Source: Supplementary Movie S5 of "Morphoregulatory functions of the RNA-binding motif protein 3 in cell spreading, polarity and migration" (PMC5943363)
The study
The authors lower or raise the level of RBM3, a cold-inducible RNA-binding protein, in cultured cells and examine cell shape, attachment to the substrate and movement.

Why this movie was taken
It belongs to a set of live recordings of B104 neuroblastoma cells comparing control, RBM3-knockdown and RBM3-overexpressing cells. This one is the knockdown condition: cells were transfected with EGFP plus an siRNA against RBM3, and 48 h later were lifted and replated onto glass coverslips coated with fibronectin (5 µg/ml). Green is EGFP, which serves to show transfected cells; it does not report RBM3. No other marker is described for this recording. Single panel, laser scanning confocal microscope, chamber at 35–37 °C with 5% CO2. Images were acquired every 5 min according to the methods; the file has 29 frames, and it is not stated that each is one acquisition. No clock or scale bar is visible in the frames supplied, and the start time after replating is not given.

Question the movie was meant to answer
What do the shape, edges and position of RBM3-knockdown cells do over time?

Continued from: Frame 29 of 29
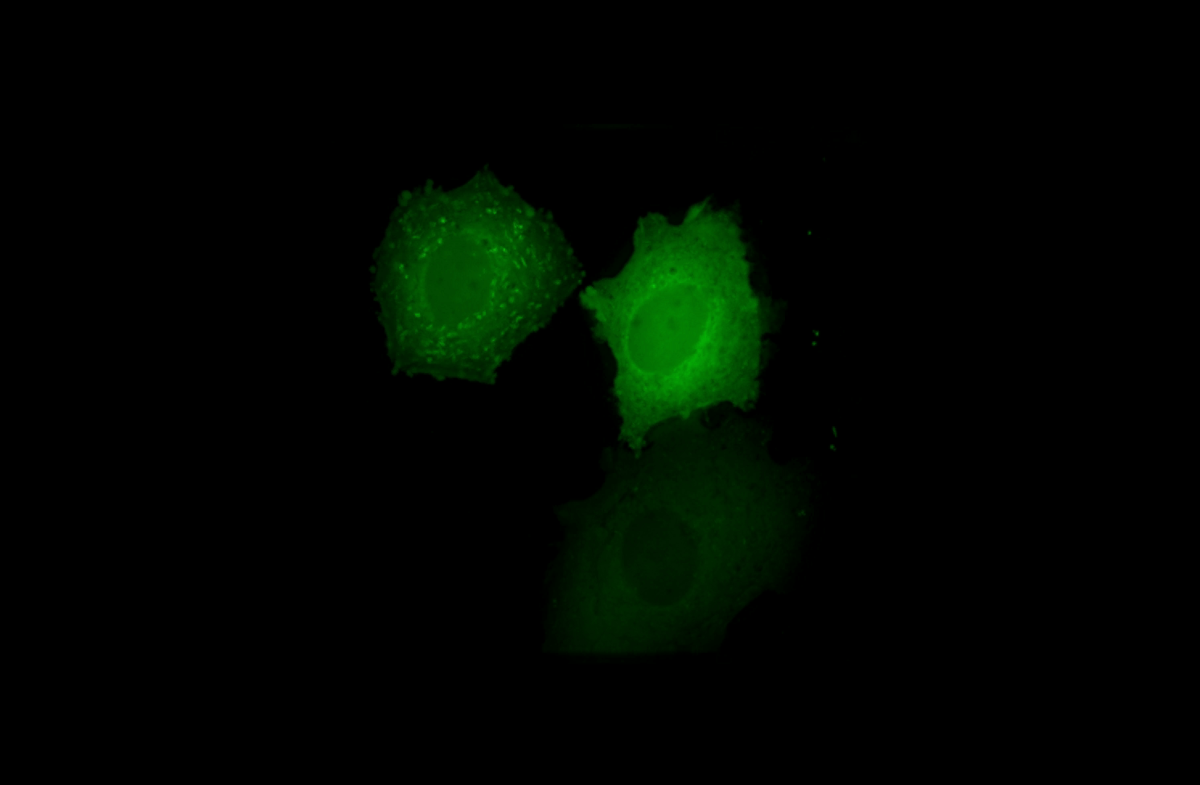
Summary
In spreading cells, actin pushes sheets outward, integrin adhesions hold them to fibronectin, and myosin II pulls back; where membrane leaves the cortex, pressure makes blebs. Travel requires one side to win. If each frame is one 5-min acquisition, the movie lasts about 140 min.

Both brighter cells spread in place: each gains about 45% in area, mostly by frames 10–12 (45–55 min), and keeps it. Their EGFP dims while its total stays about constant, as expected if the cells flatten. On top of this their edges keep changing. They blebbed by frame 4 (about 15 min), looked more angular at frame 8 (35 min), blebbed again by frames 12–14 (55–65 min), then alternated. The bright cell made angular lobes around frames 21–22 (100–105 min), blebbed along one flank at 26 (125 min) and extended new lobes by 29 (140 min), with little change in area. The faint cell stretched, lost about a quarter of its visible area in one frame when its hold released (frame 11, 50 min), contracted into a spindle at 14 and respread by 18–22 (85–105 min). It again abuts or underlaps its bright neighbour, so contact did not repel it lastingly. Myosin tension overcoming weak adhesions probably explains these cycles, but no marker shows either, and focal changes exaggerate some switches.

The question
These RBM3-knockdown cells repeatedly reshape their edges without holding a front. Two bleb persistently and alternate rounded buds with angular lobes (frames 4, 8, 14, 22, 29); the third contracts and respreads with fewer blebs. Net displacement is small. The faint cell's nucleus ends a little over half its own width from its start, after swinging out by nearly a full width around frame 15; the other two nuclei end only about a quarter to a third of a width away. Possible stage drift or frame alignment limits precision, and the field border cuts off the faint cell's far end. A fourth cell crept in at the border until about frame 17, drew back from frame 21 and is out of view by frame 28; I cannot tell whether it retracted, moved or drifted out.

In two wide-field recordings from the same paper (Movies S2 and S4), many EGFP-labelled cells elongate and travel about one cell diameter or more over the same number of frames, whereas these three move less than a fifth of a diameter. The conditions and frame interval of those recordings are not known to me, so they show what such cells can do rather than serve as a control.

The movie answers the descriptive question partly: edge behaviour clearly, migration only for three cells over a short period. It cannot show that RBM3 loss causes this, without matched controls and confirmed knockdown.

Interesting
1. The dimmest cell contracts smoothly while brighter cells bleb. EGFP and siRNA uptake may covary, so it may keep more RBM3; it may also simply be flatter. Low confidence, from three cells. Staining each cell for RBM3 after imaging, with control siRNA and siRNA-resistant rescue, would test this.

2. Bleb-rich edges and angular, adhesive-looking edges alternate while spread area stays nearly constant, suggesting contractility and adhesion near a balance point. Moderate confidence that edges change, low that both cells switch together, because focus shifts too. Fast z-stacks with actin and paxillin markers, plus ROCK or myosin inhibition, would separate these explanations.

3. The upper cell's nucleus moves off-centre by frame 18 and changes orientation between frames 28 and 29 while its outline hardly moves. Its puncta are rounder at frame 1 than at frames 22 and 29, but they already look elongated at frame 4 and their shape varies from frame to frame with no steady trend. The nucleus may be repositioned by motors on microtubules, and the puncta may be endosomes or lysosomes moving along the same tracks; a change of optical section could mimic both. Low confidence. Nuclear, LysoTracker and Rab markers, z-stacks and nocodazole would test this.

